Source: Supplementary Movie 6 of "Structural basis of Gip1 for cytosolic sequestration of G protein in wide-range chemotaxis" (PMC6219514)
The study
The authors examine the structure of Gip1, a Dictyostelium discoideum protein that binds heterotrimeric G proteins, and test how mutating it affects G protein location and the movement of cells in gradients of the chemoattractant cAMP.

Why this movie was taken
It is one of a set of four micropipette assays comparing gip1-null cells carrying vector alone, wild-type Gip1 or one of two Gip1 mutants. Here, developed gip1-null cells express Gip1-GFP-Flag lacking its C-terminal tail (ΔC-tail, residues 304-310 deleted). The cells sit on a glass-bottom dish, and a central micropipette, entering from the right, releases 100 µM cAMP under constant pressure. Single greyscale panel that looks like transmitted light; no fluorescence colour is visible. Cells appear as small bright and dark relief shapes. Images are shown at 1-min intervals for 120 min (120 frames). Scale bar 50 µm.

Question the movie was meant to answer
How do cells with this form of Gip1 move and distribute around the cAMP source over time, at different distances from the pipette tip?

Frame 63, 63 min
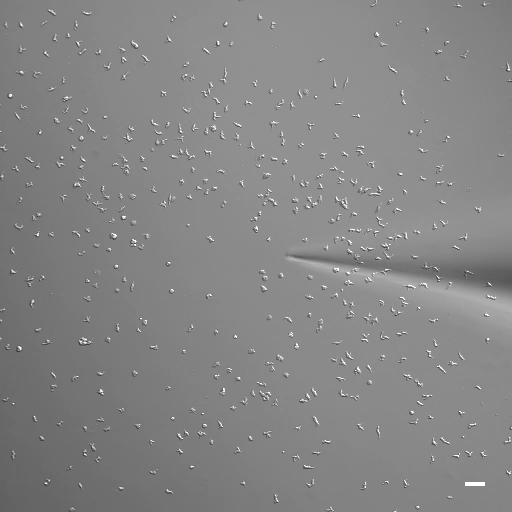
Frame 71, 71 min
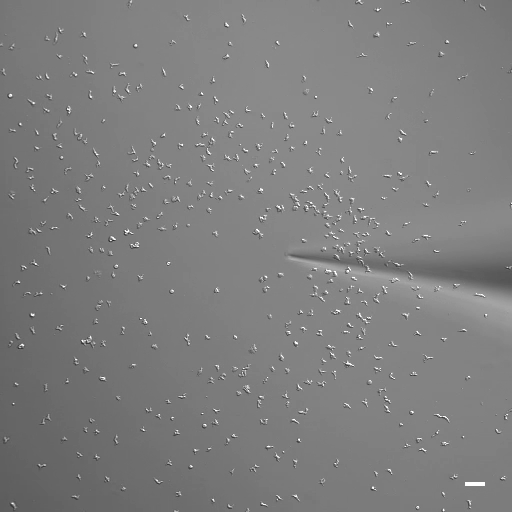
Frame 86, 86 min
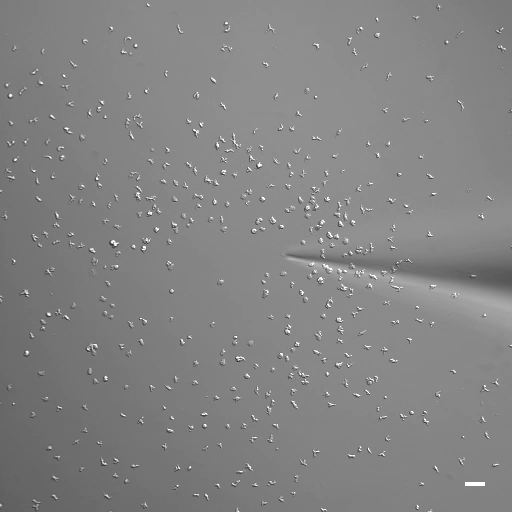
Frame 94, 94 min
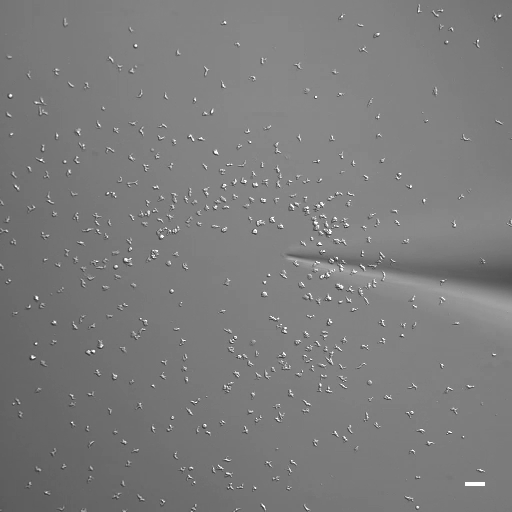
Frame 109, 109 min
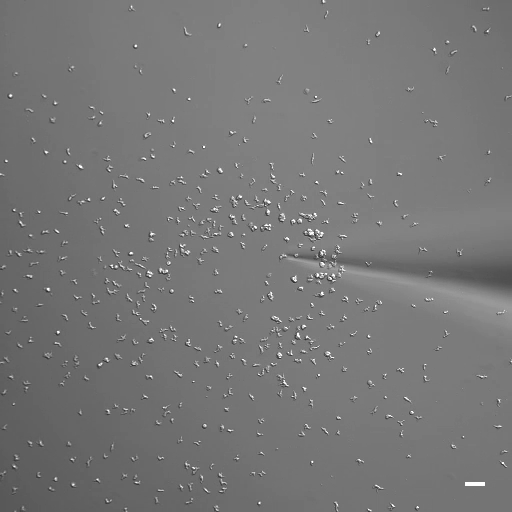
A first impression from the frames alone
Inner cells round up for more than ten minutes just as outer cells resume chemotaxis. Seen: from about 80 min many lobed inner cells become compact and rounded and remain so to about 94 min, while outer cells become slender or lobed and crawl at 4-8 µm per minute. Established: the cringe after a cAMP rise normally lasts only a minute or two before cells re-spread. Inference: rounding this long suggests that cells re-exposed to high cAMP cannot rebuild a front, perhaps because adaptation or recovery of membrane G protein is slow without the Gip1 tail. These cells were lobed at similar positions before the pause, so distance alone does not set the state and prior exposure history may matter.

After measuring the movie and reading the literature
Some near-source cells restart late after a pause
In one movie of a mutant amoeba, cells across the whole field slowed for several minutes, most distant cells then moved again quickly, and a larger share of cells 100-150 micrometres from the chemical source stayed still for up to about ten minutes more; why is not known.

The cause is untested: no other movie met the same step, cAMP delivery is not shown, and no signalling reporter was imaged. What follows is one event in one of four movies.

Developed amoebae crawl up cAMP with a front, and a sudden rise makes them lose it briefly (established knowledge). The reader saw inner cells round up for over ten minutes while outer cells moved off.

The pause is seen. Over frames 73-79 cells throughout the field slow, and inward motion at 250-450 µm drops from 4.0 to 0.7 µm/min. Beyond 200 µm speed returns in one step. An uneven frame interval at that step is not excluded, but the slowing is gradual and cells change shape in place. Vector, wild type and D208A have no comparable pause; wild type has a small far-field dip.

The inner lag is seen but modest. At 100-150 µm, 5 of 49 cell positions were immobile before the pause, 23 of 60 at frames 84-88, and 6 of 72 at 99-106. Against it, 15 of 65 were immobile at 54-60, D208A swings more widely with no pause, and outer tracks also took several minutes to regain full speed. Of 7 inner tracks, all 7 were slow after the pause, but only 3 had been moving before it.

The rounding is weaker than claimed. In the named sector the round fraction goes 0.26, 0.40, 0.26, yet it was already 0.38 at 60-66. Ring medians for inner cells do not change, while cells at 200-400 µm became slightly rounder rather than more slender. So prolonged rounding peculiar to inner cells is not shown.

The simplest account, by inference, is a disturbance of cAMP delivery from the pressure-driven pipette, after which cells at highest dose, where ΔC-tail cells already do poorly, restarted last. I put this at about 50%. De-adaptation, ordinary fluctuation, a cell-made wave, uneven timing and a Gip1-specific slow reset remain. The last is about 10%: neither supported nor excluded.

The nearest paper is the source itself. It reports the standing near-tip defect, and Fig. 7b sorts by distance without time; no passage found mentions the pause. Related papers on high-dose defects describe no pause-and-return in the passages read. What is left as new is a single unexplained restart pattern. The authors' 10-s images and pipette dye around 73-81 min would show whether delivery failed; an off/on step on wild-type and ΔC-tail cells would test the Gip1 reading.

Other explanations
1. Slow resetting of membrane G protein without the Gip1 tail. For: no Gα2 translocation in ΔC-tail (Fig. 7e). Against: 0 of 3 control movies met the step, no reporter, and inner cells recover. About 10%.

2. De-adaptation during the pause, with any genotype losing its front on return to high cAMP. For: some same-radius cells moved before it. Against: only 3 of 7 tracks show this; cannot be separated from a changed dose. About 13%.

3. Ordinary fluctuation, crowding or arrival in the stalled zone. For: D208A swing, 15 of 65 immobile at 54-60, 4 of 7 tracks slow beforehand. Against: share falls to 6 of 72 at the same radius; timing follows the pause. About 12%.

4. A cAMP wave made by cells (no caffeine mentioned for this assay). For: field-wide. Against: no travelling front seen, one event in two hours. About 8%.

5. Playback, focus or stage artefact. For: the one-step restart, and frame correlation of 0.58 at 79-80, could reflect an uneven frame interval; lower inward/speed ratio does not exclude it, because small displacements are noisier. Against: correlation rises gradually over 72-79, shapes change in place, outer contrast is flat, and it would not explain the lag after 80. About 7%.

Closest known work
PMC6219514 (source, opened) is nearest: same strain and assay, standing loss of chemotaxis near the tip. Left as new: only a time-resolved pause and late inner restart, seen once.

PMC8369479 (opened, passages): review; gip1Δ cells lose chemotaxis at high cAMP. No recovery after a step in the passages read.

PMC8362602 (opened, passages): c2gapA− cells are defective in 10 µM cAMP gradients, with roundness measured. Other gene; no pause-and-return in the passages read.

PMC9630474 (opened, passages): review; prolonged Ras activity and impaired chemotaxis in high gradients in RasGAP mutants. Possible kind of mechanism, not a test here.

PMC3795335 (opened, passages): adapted cells stay refractory until de-adapted; roundness scored. Other gene and stimulus.

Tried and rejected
Coarse segmentation merged neighbours, replaced in a check. Median shape by ring showed no inner rounding; the sector count did, but the sector came from the finding and its baseline (66-79) leaves out 60-66, when the fraction was 0.38. Whole-event tracks are few (7 within 150 µm), links were not checked by eye, and long tracks favour slow cells. The debris patch was crossed by cells and is no focus control. Inward/speed ratio was dropped as evidence against uneven frame intervals. Searches 26, 31 and 37 found no matching report.

